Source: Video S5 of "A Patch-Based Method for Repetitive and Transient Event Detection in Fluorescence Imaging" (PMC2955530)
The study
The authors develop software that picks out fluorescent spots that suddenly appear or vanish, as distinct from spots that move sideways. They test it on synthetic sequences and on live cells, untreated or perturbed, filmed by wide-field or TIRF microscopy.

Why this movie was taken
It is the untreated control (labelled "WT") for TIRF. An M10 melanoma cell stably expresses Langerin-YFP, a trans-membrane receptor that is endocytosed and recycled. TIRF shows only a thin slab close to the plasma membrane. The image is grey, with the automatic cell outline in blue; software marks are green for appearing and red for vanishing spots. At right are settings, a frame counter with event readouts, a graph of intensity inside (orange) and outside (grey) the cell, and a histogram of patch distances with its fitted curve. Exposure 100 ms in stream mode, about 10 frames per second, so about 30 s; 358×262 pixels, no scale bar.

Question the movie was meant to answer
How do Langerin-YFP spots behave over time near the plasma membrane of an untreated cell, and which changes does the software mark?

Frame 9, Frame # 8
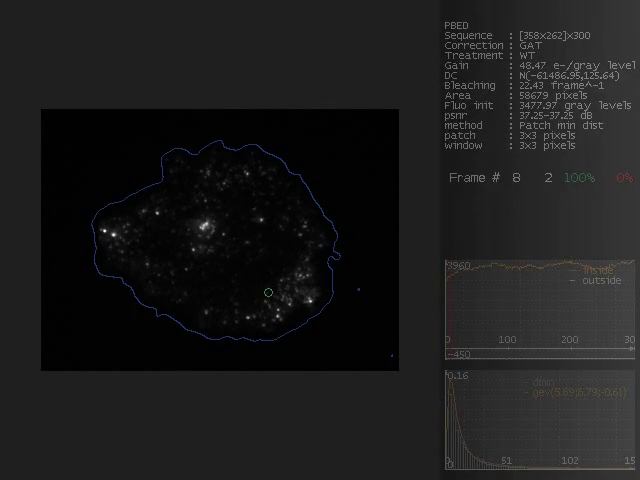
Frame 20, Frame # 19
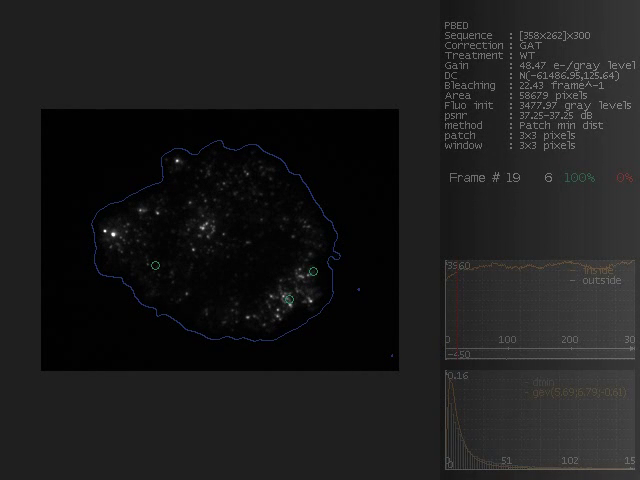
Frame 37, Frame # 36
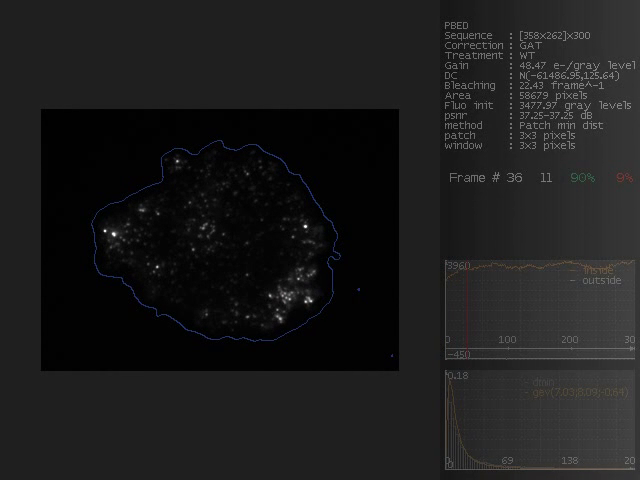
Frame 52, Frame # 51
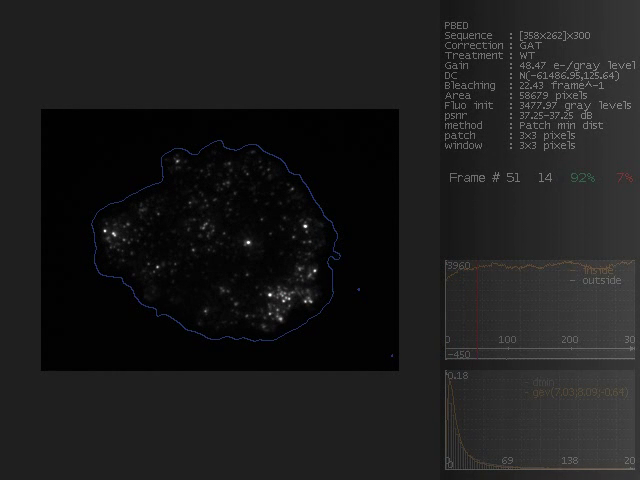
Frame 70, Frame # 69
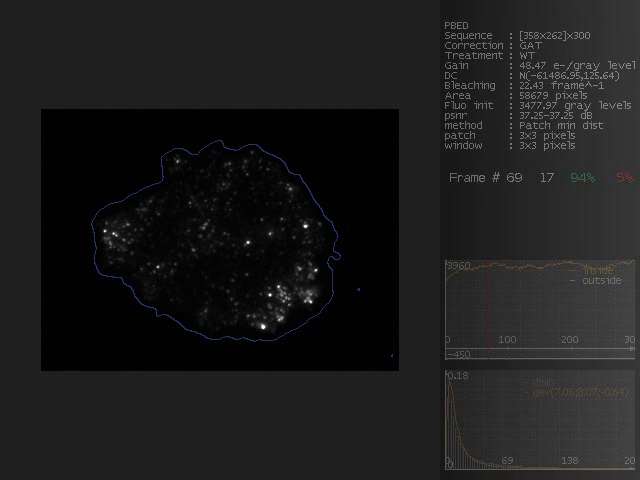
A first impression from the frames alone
A second large interior delivery lands inside the footprint of the first, about 17 s later. Seen: the first delivery (clock 1-8) leaves a loose constellation of points. The surge marked at clock 171, bright by 172-173, falls within the area those points covered, at a spot already faint but visible at about 161-170. It again leaves a core and scattered points. The notes described both but never linked them, and this is far from the dense marginal group, so high local density does not readily explain it. Inference: an interior delivery site may be stable, or a residual carrier from the first event may have fused or risen later. Two events could coincide by chance.

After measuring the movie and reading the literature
Two nearby receptor deliveries, no closer than chance
About 17 seconds after one packet of receptor flared at the cell surface, a newly arrived packet flared 11-13 pixels away; this is one pair in one cell, and with so many flares a pair this close is expected by chance.

Langerin is a receptor that cells swallow and return to their surface. In this one untreated cell, the first reader saw a large packet arrive in the interior at the start and another surge in the same patch about 17 s later, and asked whether the patch is a reused delivery site or whether the first packet left something behind.

The weak point comes first. This is one pair in one cell, and a test on 15 interior bursts would detect a single revisited site only about 8-9% of the time. The movie cannot prove the two surges independent.

Both surges are real. The first brightens at frame 5 and its light spreads outward. The second surges at frame 173, 11-13.5 pixels away. Drift and repeated frames are excluded.

Three details need correcting. The second spot was no faint remnant: it appeared within about two frames, already bright, and stood still about 1.2 s before flaring. An older dim point beside it persisted separately, and no neighbour moved in. Much of the 'constellation' credited to the first packet predates it: eleven points lie within 20 pixels in frames 1-3. The second surge left no measurable new scatter.

The nearness is not unusual. Among 15 interior bursts, three pairs are closer than 13 pixels, with 3.3 expected; among the eight strongest, one, with 0.9 expected. Weighting by local brightness changes nothing. The same statistic readily detects whole-cell crowding. Video S6 offers no interior bursts.

Two measurements cut against a neat story. Only 1 of 15 interior bursts, this one, stood still before flaring; the rest began within a frame. At the flare the fitted centre shifted by 0.7-0.8 pixel and later largely returned, so a second carrier landing beside the first remains possible.

In the paper, Fig. 1D shows the same course in another Langerin cell, described as docking followed by diffusion. Figs 4, 7 and 8 do not show event positions in this cell, and I found no account of repeat landings in the text I read. Related work models Langerin fusion in these cells; reused exit sites are known for other cargo.

I conclude that a new carrier arrived and flared at a place no closer to the first than chance predicts, about 75% likely. Docking and fusion are inferred. Many more interior events, and a deeper channel, would be needed to test site reuse.

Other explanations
(1) Reusable interior site or zone: 1 pair, 11-13.5 px off-centre, pair counts at the random level; power too low to exclude; about 0.10. (2) A second carrier landed on the one already standing there, so the flare is not the standing spot's own: the 0.7-0.8 px shift and widening allow it, their return favours spread; about 0.08. (3) A residual carrier from E1: the older point persists separately and the newcomer appears in about two frames; a carrier hidden deeper is untestable; about 0.05. (4) Glide from a neighbour: the largest nearby loss is -10.5 about 27 px away, against a gain of +68; about 0.01. (5) Drift, repeated frames or overlay: excluded as far as tested; about 0.01.

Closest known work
PMC2955530 (opened; Fig. 1D) is nearest: same cell line, probe and microscopy, and the same arrive-stand-flare course; it does not treat repeat landings. What is left as new is only one nearby pair at chance level. PMC5525284 (passages opened): models Langerin and transferrin receptor fusion in M10 cells, with release then diffusion; no recurrence in the passages read. PMC3592853 (passages opened): GLUT4 can stay at its fusion site and be caught by pre-existing clusters; different cargo and cell. PMC10883806 (passages opened): virus particles exit at preferential sites; reuse shown, but different cargo and peripheral. PMC4571095 (passages opened): transferrin-receptor vesicle fusion by TIRF; no repeat-site result in the passages read.

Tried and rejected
Random placement at several thresholds, unweighted and brightness-weighted: no clustering; the lowest of many P values was 0.06 (spot threshold 35, under 5 px), not carried to neighbouring cuts. For spot arrivals near E1, 3 within 20 px against 2.15 expected. Descent from an E1 point: not supported. Bursts loading pre-existing points: pre/post correlations in 6 bursts were no better than control regions for most (E1 0.76 against 0.62, others 0.64-0.86 against 0.81-0.86); E1's mean rise (+7.87, control 95% limit 7.69) is what spreading glow would give, so not claimed. 'Ordinary dock-then-flare' as the usual interior course: rejected, 1 of 15. An early detector mask failed and was redone; the mask area (36180 px) differs from the movie header (58679), unexplained.

